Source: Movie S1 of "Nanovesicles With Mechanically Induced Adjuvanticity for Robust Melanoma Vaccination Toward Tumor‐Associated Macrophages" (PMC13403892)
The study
The authors make nanovesicles whose rigidity is set by the length of helical polymer chains (Chol-PItEGm) on their surface, and test how macrophages interact with them and respond.

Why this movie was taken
The vesicles are too small for optical tweezers, so 2 µm polystyrene beads coated with flexible mPEG2000 or with helical chains of three lengths (P20, P30, P50) stand in for them. Left panel: brightfield image of one trapped bead and one RAW264.7 mouse macrophage, attached to glass and fixed with paraformaldehyde; no fluorescent marker. The bead is moved toward the cell at 1 µm/s, held for 4 s and withdrawn, for five cycles. Right panel: plot of baseline-subtracted trap force (pN, negative values upward; force to the right counts as positive) against time (0 to about 85 s), with one coloured line per bead type and a dashed vertical line that appears to be a time cursor. Which coating the filmed bead carries is not labelled. No scale bar.

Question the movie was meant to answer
What force is recorded as a coated bead is brought to a macrophage and withdrawn, and does it depend on the coating?

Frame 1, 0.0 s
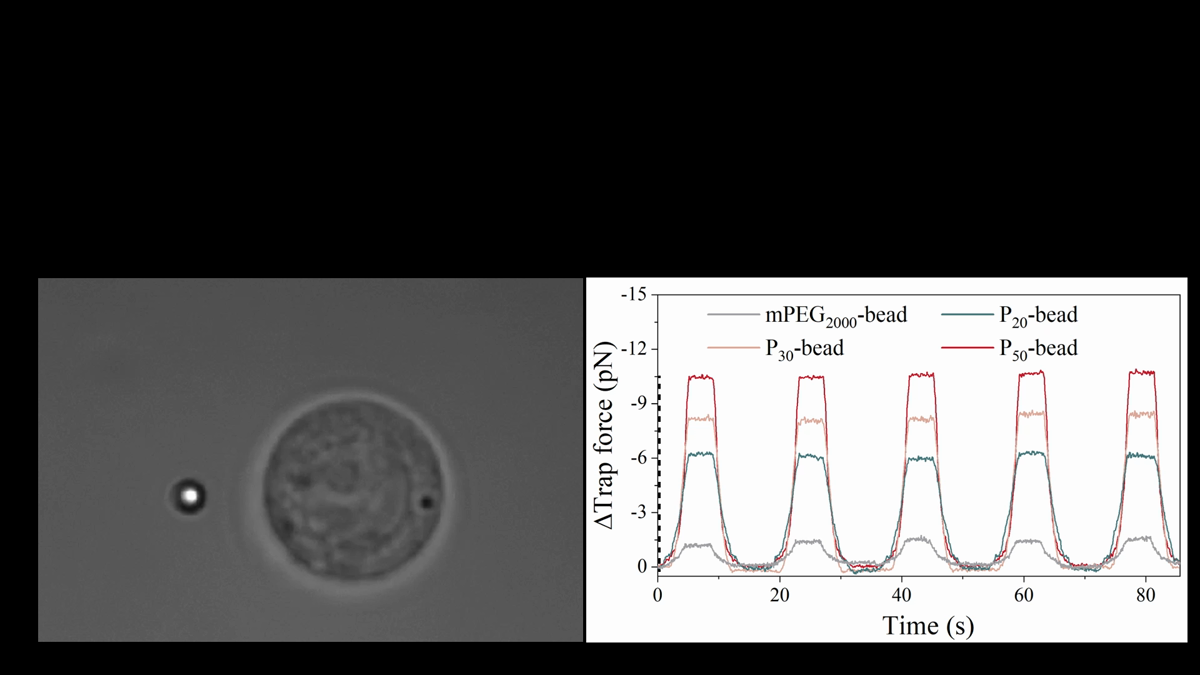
A macrophage normally meets a particle through its glycocalyx and membrane receptors, backed by a contractile actin cortex that can reshape the membrane to engulf it. This RAW264.7 cell has been fixed with paraformaldehyde, so its proteins are crosslinked and it cannot signal, ruffle or phagocytose. What remains to be probed is passive: how its preserved surface and cortex meet a polymer layer on a bead, as a stand-in for a vesicle. Flexible mPEG2000 should form a soft, hydrated layer, whereas the helical chains are probably stiffer.

The cell is now untouched. It is rounded, with a smooth outline and granular cytoplasm, and the trapped bead sits clear of it across a gap of one to two bead widths. The time cursor stands at zero, where the force is near baseline.

The traces are already drawn in full, so they preview the result: hold plateaus of about −1.3 pN for mPEG2000, −6 for P20, −8 for P30 and −10.5 for P50, similar over five cycles. Whether negative force means the cell repels the bead or draws it in depends on whether the plot gives the force from the cell or the trap's restoring force, which the sign convention alone does not settle.

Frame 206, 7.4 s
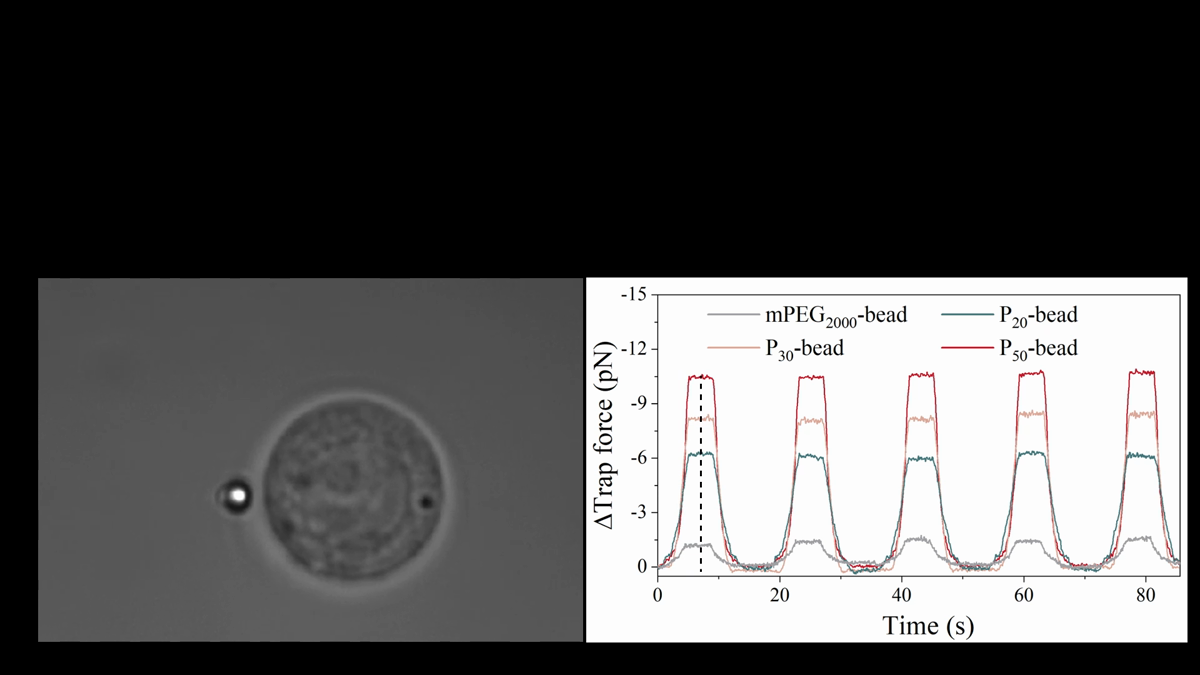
The bead is now held just outside the macrophage's visible edge, and the fixed cell meets it passively. The bead starts at about 0.9 s and stops at about 5.2 s, so at the 1 µm/s drive it travels roughly 4 µm. The cell margin shows no local indentation, and no membrane reaches out or cups the bead, as expected of a crosslinked cortex. On that scale a 2 µm bead would still lie up to about a micron from the optical margin; diffraction fringes, or a contact point above or below the focal plane, could hide a touch.

The whole cell image does shift toward the bead, by only about 40 nm. It moves as one piece and roughly in proportion to the bead's travel, unlike the force, so coupling through the stage or optics is more likely than the bead pulling or pushing the cell.

With the cursor on the first hold, all four traces are flat, so no stress relaxation or growing adhesion is evident. They level off just as the bead stops. The rise without snap-in fits compression of the coating and glycocalyx, but does not settle the sign.

P20 and P50 begin rising within the first micron of travel, too far out for molecular-scale chains. Drag at 1 µm/s is only about 0.02 pN. Unresolved protrusions, or the cell deflecting the trapping light, could contribute.

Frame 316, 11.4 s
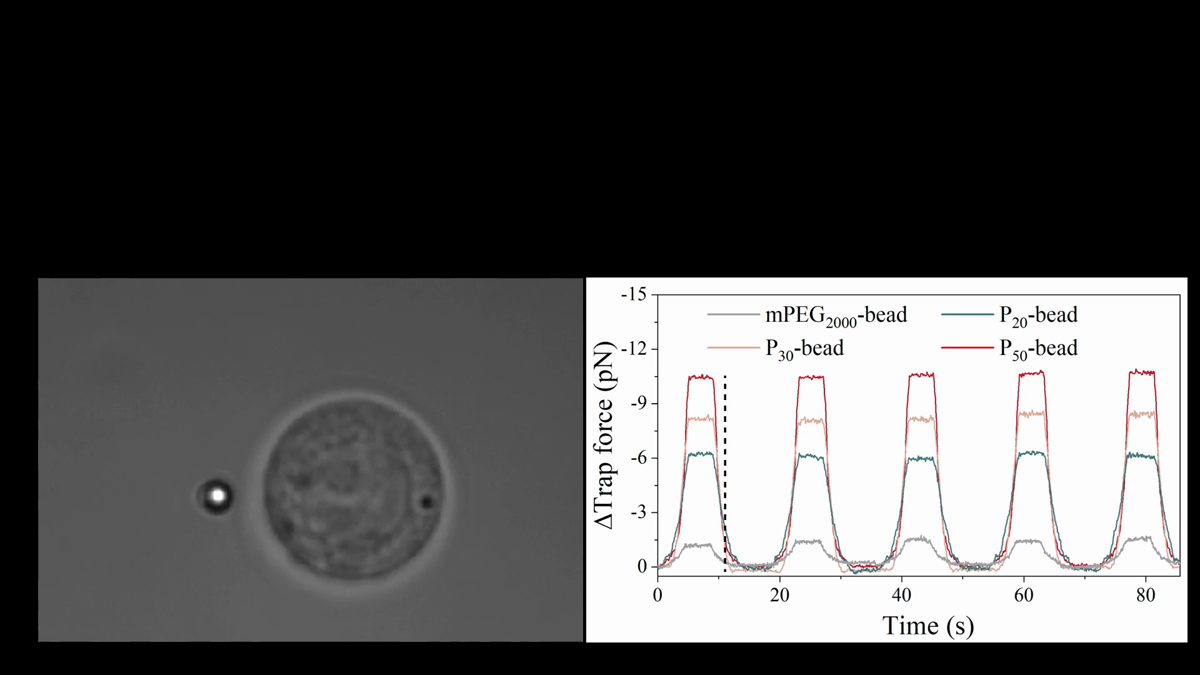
The macrophage lets the bead go without visible sticking, so this first encounter leaves no lasting attachment. After the hold, the bead starts back at about 9.6 s and has retreated nearly 2 µm, matching the 1 µm/s withdrawal. No membrane tether or bulge follows it. Fixation probably makes the cortex hard to draw out, but paraformaldehyde alone can leave membrane lipids and proteins mobile (PMC5051640), so a missing tether also suggests that little adhesion formed.

Fixation has not frozen everything: one granule at the cell's edge, several microns from the bead, shifts by about 0.2-0.3 µm between roughly 7 and 10 s. It is probably loosely held, and its distance argues against the bead causing this.

The force decays as the bead recedes, roughly retracing its rise. P50 falls steeply, P20 more gradually, and mPEG2000 has little to lose. No trace shows a rupture step or a clear opposite-sign peak, and P30's slight overshoot is near baseline drift. This favours a reversible, weakly adhesive interaction, perhaps elastic or steric repulsion, though weak attraction remains possible. About 0.5-2 pN remains across a visible gap, so the long-range contribution recurs on withdrawal.

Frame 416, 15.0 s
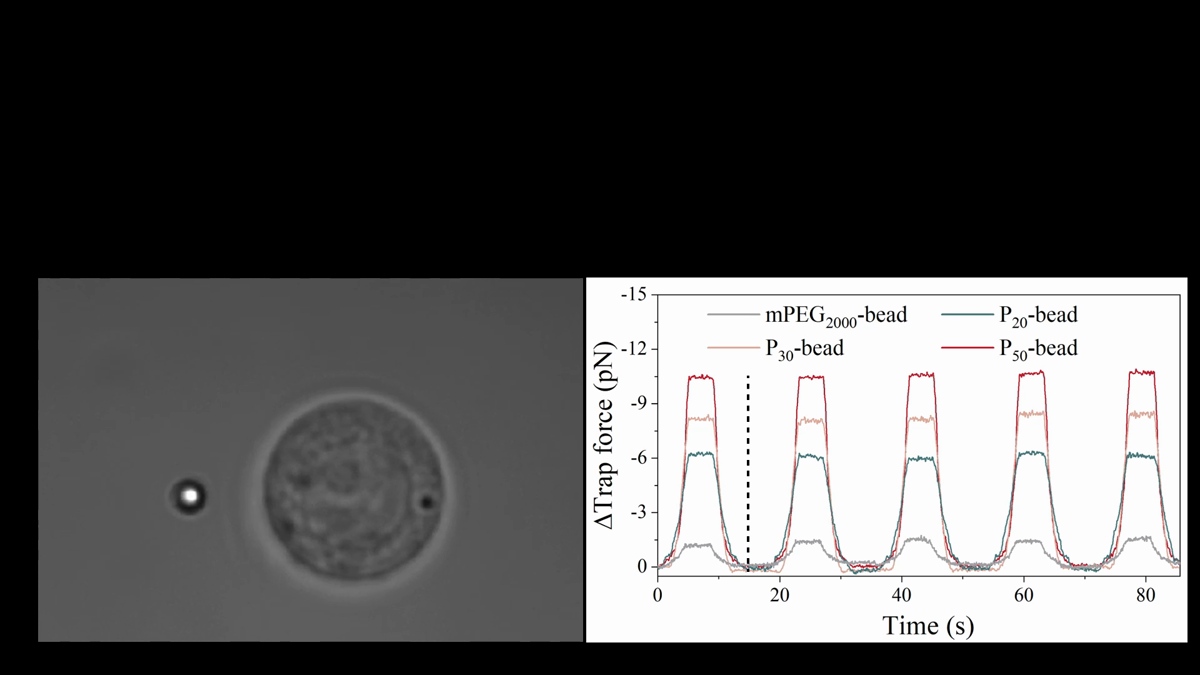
The macrophage and bead are now fully separated, and the force is back to baseline, so the first encounter leaves no detectable load on the cell. The bead retreats almost 2 µm more at the trap's 1 µm/s, then parks at about 13.9 s, one to two apparent bead widths from the cell margin. The fixed cell's outline is unchanged, and no strand spans the gap. Its whole image has returned from the tiny shift toward the bead, so that too followed bead position.

Each trace falls to within a few tenths of a pN of zero at about the time the bead stops. P30 rests slightly past zero while the bead is stationary, which points to baseline offset more than to a stretched bond, since no step shows one breaking.

The tail of the decay still persists across a gap of microns, and there P20 exceeds P50, reversing their order at the plateau. Chain length therefore does not simply set this long-range part. It probably reflects cell topography or optical effects; a plot-video timing error could not reverse the order of two traces.

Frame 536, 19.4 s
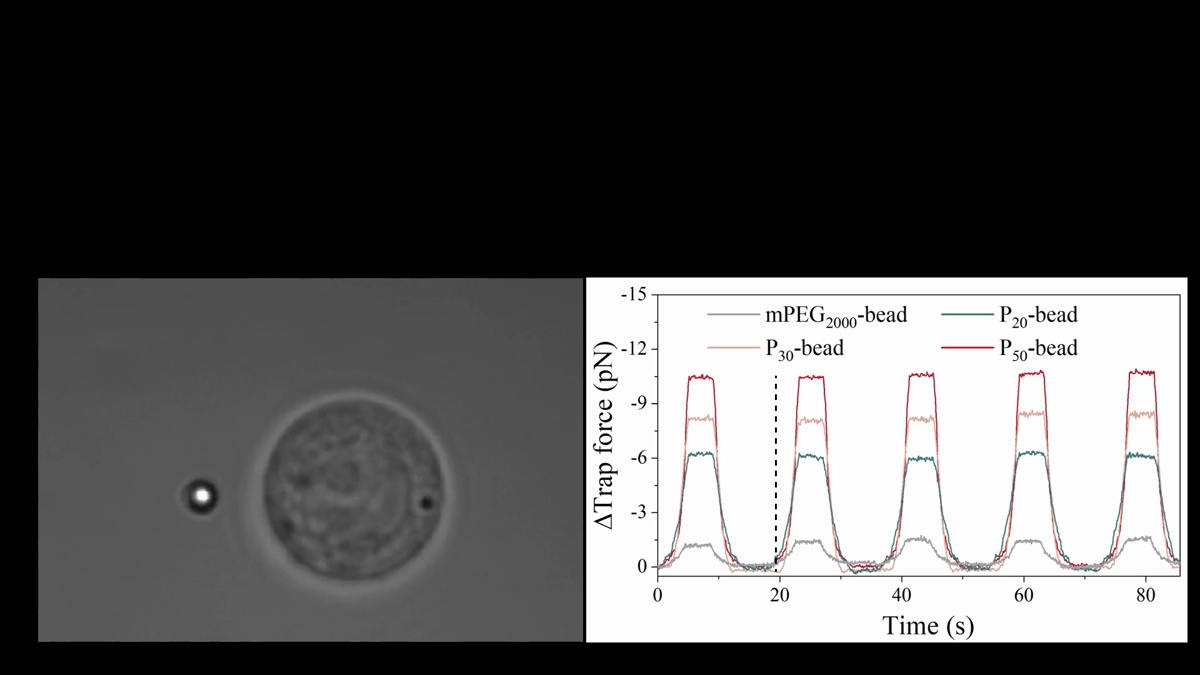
The macrophage begins its second encounter with the bead in the same passive state as before: its outline has not changed, as expected of a crosslinked cell. The bead stays parked until about 18.3 s, then moves toward the cell, covering about 1 µm by now, consistent with the 1 µm/s drive. It is still more than one bead width from the cell margin.

While the bead is parked, the traces stay flat, so no slow recoil or lingering load is evident. P30 holds its small offset throughout, supporting baseline over adhesion.

P20 and P50 leave baseline around 19 s, within about a second of the bead's start, so gross misalignment between plot and video is an unlikely reason for their long-range force. Its recurrence at such a gap favours a position-dependent signal, probably the cell disturbing the trap light, or protrusions not resolved here. P30 has yet to rise, so this onset differs between recordings, perhaps through starting distance or the cell used.

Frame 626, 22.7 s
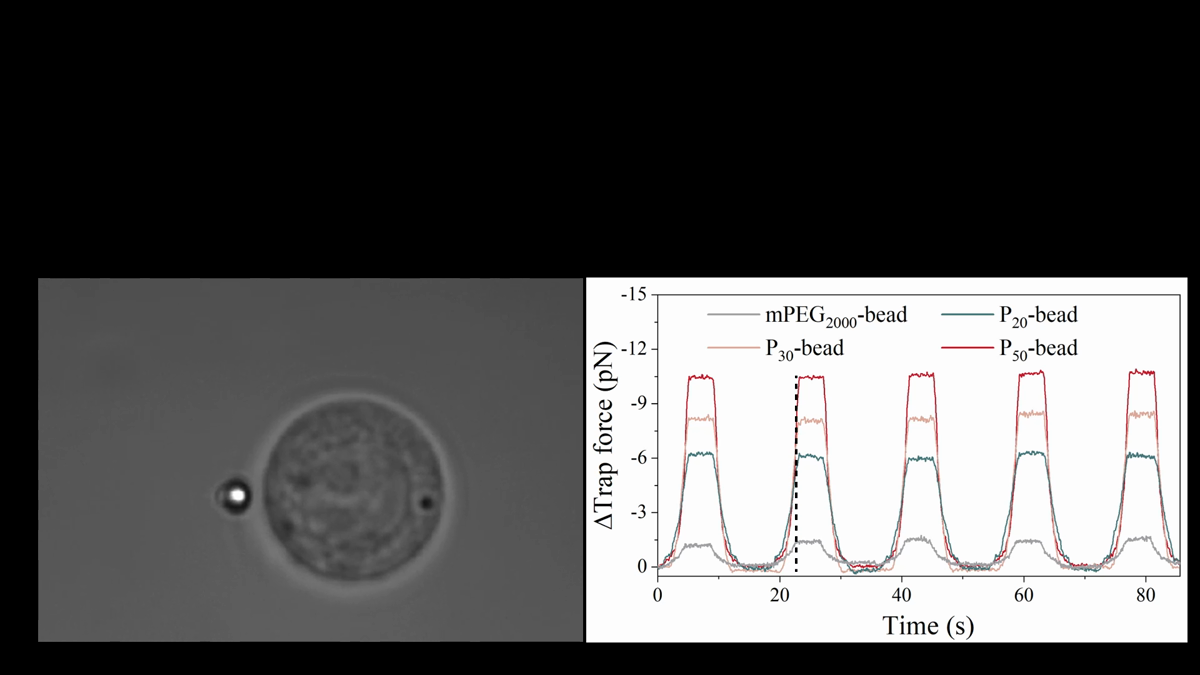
The macrophage is again approached closely, and its surface stays passive: the margin neither dents nor reaches toward the bead, which advances steadily by about one apparent diameter and is now practically at its holding position. The gap still visible, a fraction of a bead width, is therefore the hold gap, not distance left to close.

Force climbs slowly at first, then steeply over roughly the last micron. P20 leads early, at about −2 pN versus −1 for P50 near 21 s, although both left baseline together near 19 s. P30 left it only at about 20.5 s. P50 and P30 overtake P20 between 22 and 22.5 s. At the cursor P50 is about two thirds of the way to its plateau, while mPEG2000 is already near its own, at about −1.4 pN. The interaction therefore seems to have two parts: a weak far one that does not follow chain length, and a steep near one that does, perhaps from stiffer or longer chains pressing on the glycocalyx.

The same curve shape as in the first approach argues against lasting damage or carried-over adhesion. However, the steep rise occurs with a gap still visible, so unresolved protrusions or optical disturbance by the cell could contribute.

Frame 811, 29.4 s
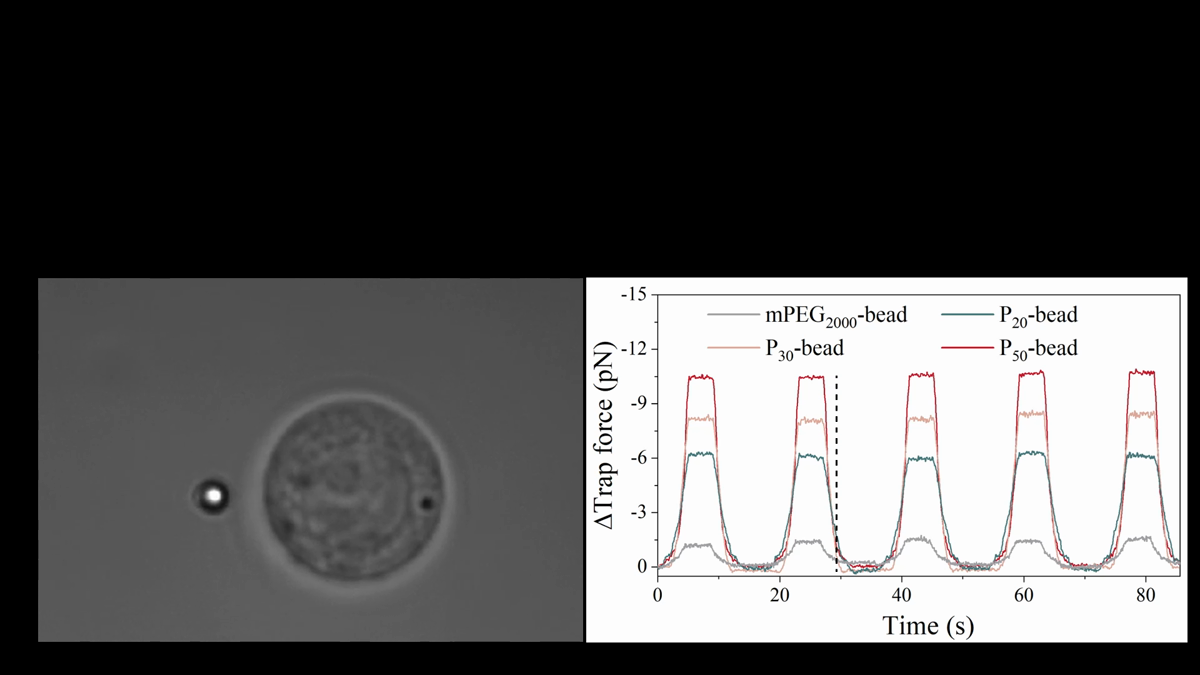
The macrophage undergoes and ends its second encounter without sticking or remodelling. The bead stays put for about 4 s, then from about 27 s retreats around 2.2 µm at near the drive speed. It does not lag behind, and the crosslinked cell margin neither dents nor is drawn out.

During the hold, P50 and P30 stay flat and P20 sags by only about 0.2 pN. Each plateau nearly matches the first cycle, so there is no evidence of progressive bonding, coating loss or cell softening, and the load, if it is mechanical, looks mainly elastic or steric.

On withdrawal the three helical traces fall together, converging near −4 to −5 pN at about 28 s. By 29.4 s P20 is again highest, near −2 pN. The chain-length ranking thus holds only close in.

Because a gap stays visible throughout the hold, contact would have to be made through the glycocalyx, through unresolved protrusions or out of the focal plane; optical disturbance remains possible.

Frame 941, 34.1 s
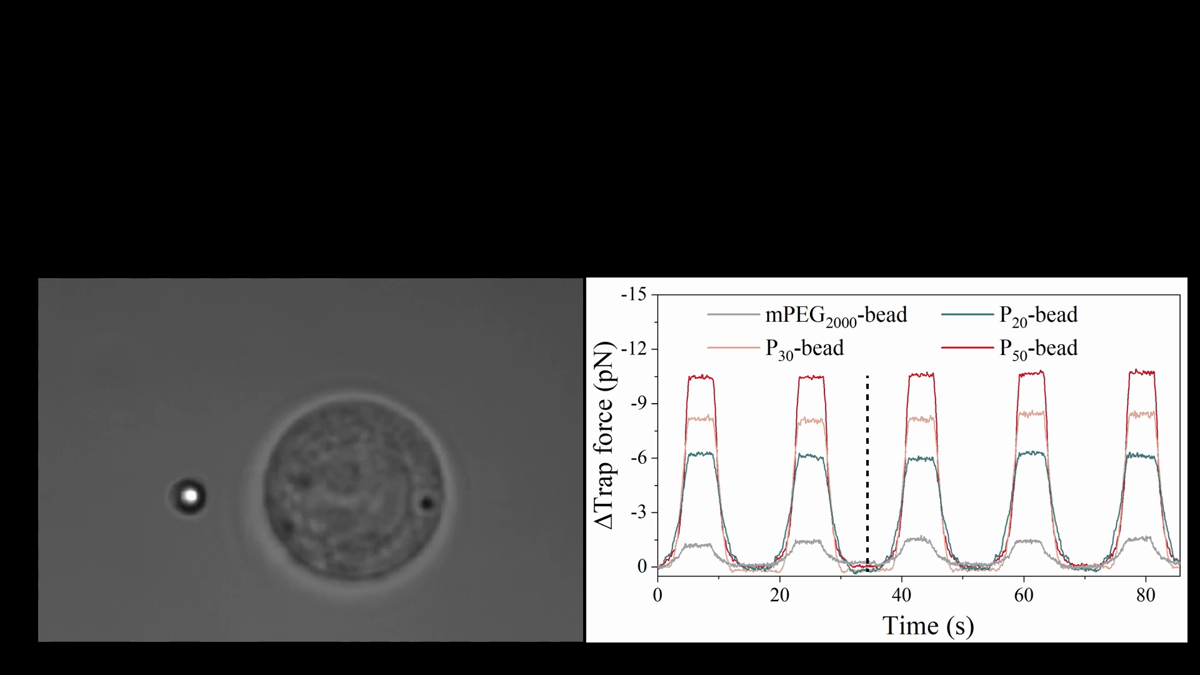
The macrophage is again clear of the bead and carries no sign of the second encounter. Its margin and granules are unchanged, and no strand spans the gap. The bead withdraws steadily at about the drive speed, without the lag or jump a breaking tether might cause, and is parked by about 31.7 s, one to two bead widths away.

The last part of the force fades smoothly during this retreat and is flat once the bead stops, so the residual signal tracks position rather than slow relaxation of the cell. P20, highest in the far tail, settles slightly past zero beside P30, while P50 rests near zero and mPEG2000 keeps about −0.2 pN. A fixed offset therefore cannot explain P20's larger long-range signal.

These resting levels differ slightly from the previous pause, most plausibly through baseline drift. They limit what can be said about adhesion: any lasting bond or deformation would have to load the bead by less than a few tenths of a pN, small beside the helical-chain plateaus.

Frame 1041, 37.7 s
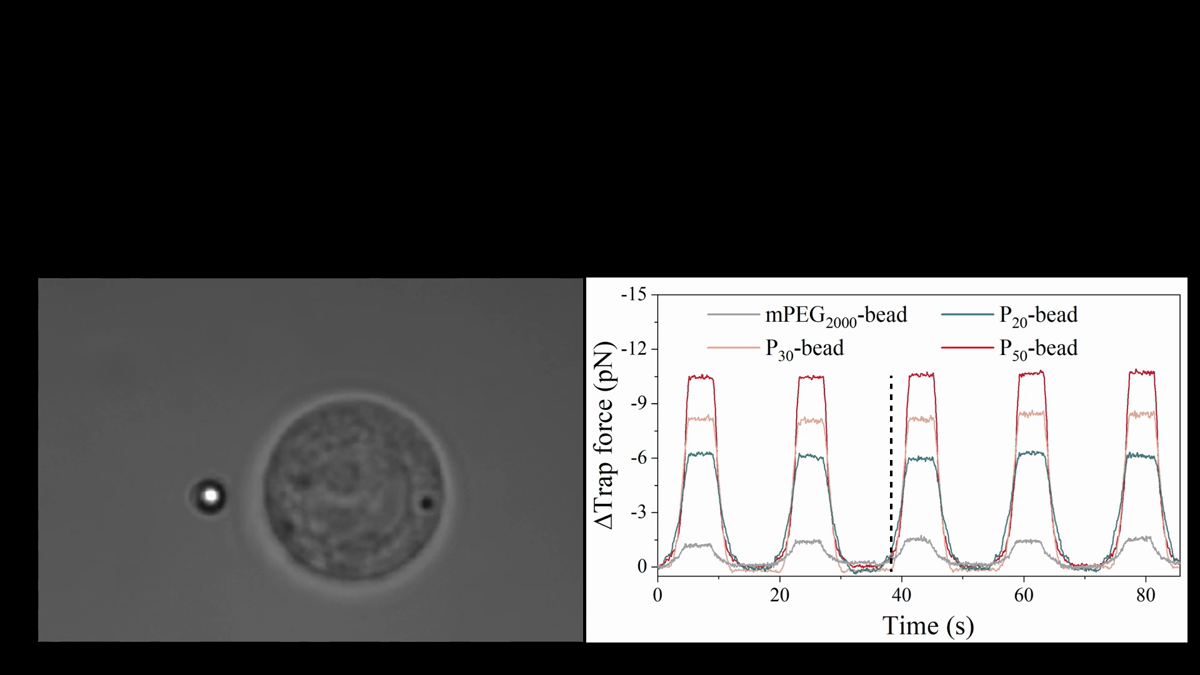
The macrophage enters its third encounter as inert as before, with its margin unchanged while the bead is parked and then approaches. The bead sets off at about 35.9 s and covers roughly 1.8 µm, close to the 1 µm/s drive, leaving about one bead width to the cell.

The plot's cursor, the clock to trust, reads slightly ahead, near 38.2 s, and stood near 36.4 s when the bead set off. On that clock P20 leaves baseline at about 36.7 s, almost as the bead moves. It reaches about −0.6 pN with P50 a little below, while mPEG2000 creeps up and P30 is only about to rise. This order repeats the second approach, so it is a stable feature of each recording, not random drift.

Because P20's signal begins with almost the first motion, the parking position may already lie within its range, and baseline subtraction would then hide any constant part. Such reach again points to optical disturbance by the cell or unresolved protrusions rather than the polymer chains; the steep, coating-ranked part has yet to begin.

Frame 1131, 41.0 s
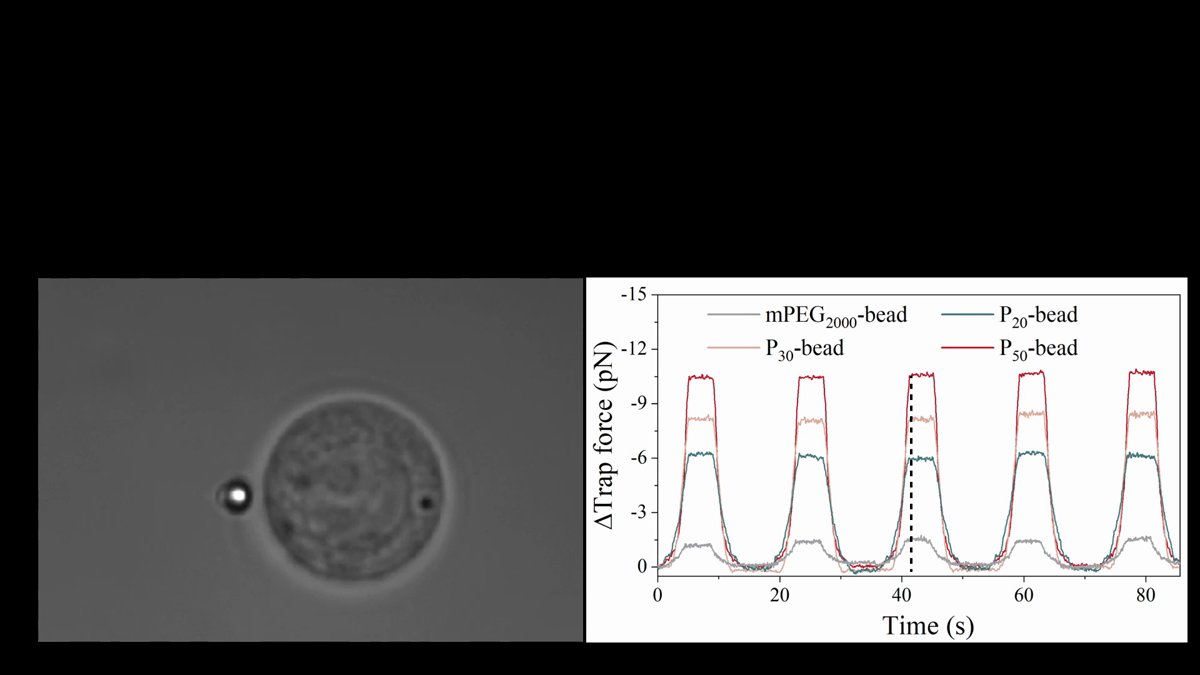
The macrophage meets the bead for the third time with the same passive response: its margin neither dents nor bulges, and nothing reaches out to cup the particle. The bead advances steadily and stops by about 40.3 s, a fraction of its width from the cell edge, without slowing as the load builds. As at the earlier holds, its diffraction fringe extends unevenly on the side away from the cell, so the cell is disturbing the light and may contribute to the signal.

On the plot's clock, roughly half a second ahead, force climbs steeply from about 39.5 to 41.3 s and levels off almost as the bead stops. The approach position therefore seems to set the load, as expected if a coating or glycocalyx is being compressed without much slow relaxation.

The helical traces level off within about 0.2 s of one another, near −6 pN for P20, −8 for P30 and −10.5 for P50, close to their earlier values. mPEG2000 levels slightly sooner, at about −1.5, a little above its previous plateaus, but its raised baseline explains part of that. No cumulative change in the cell surface is evident.

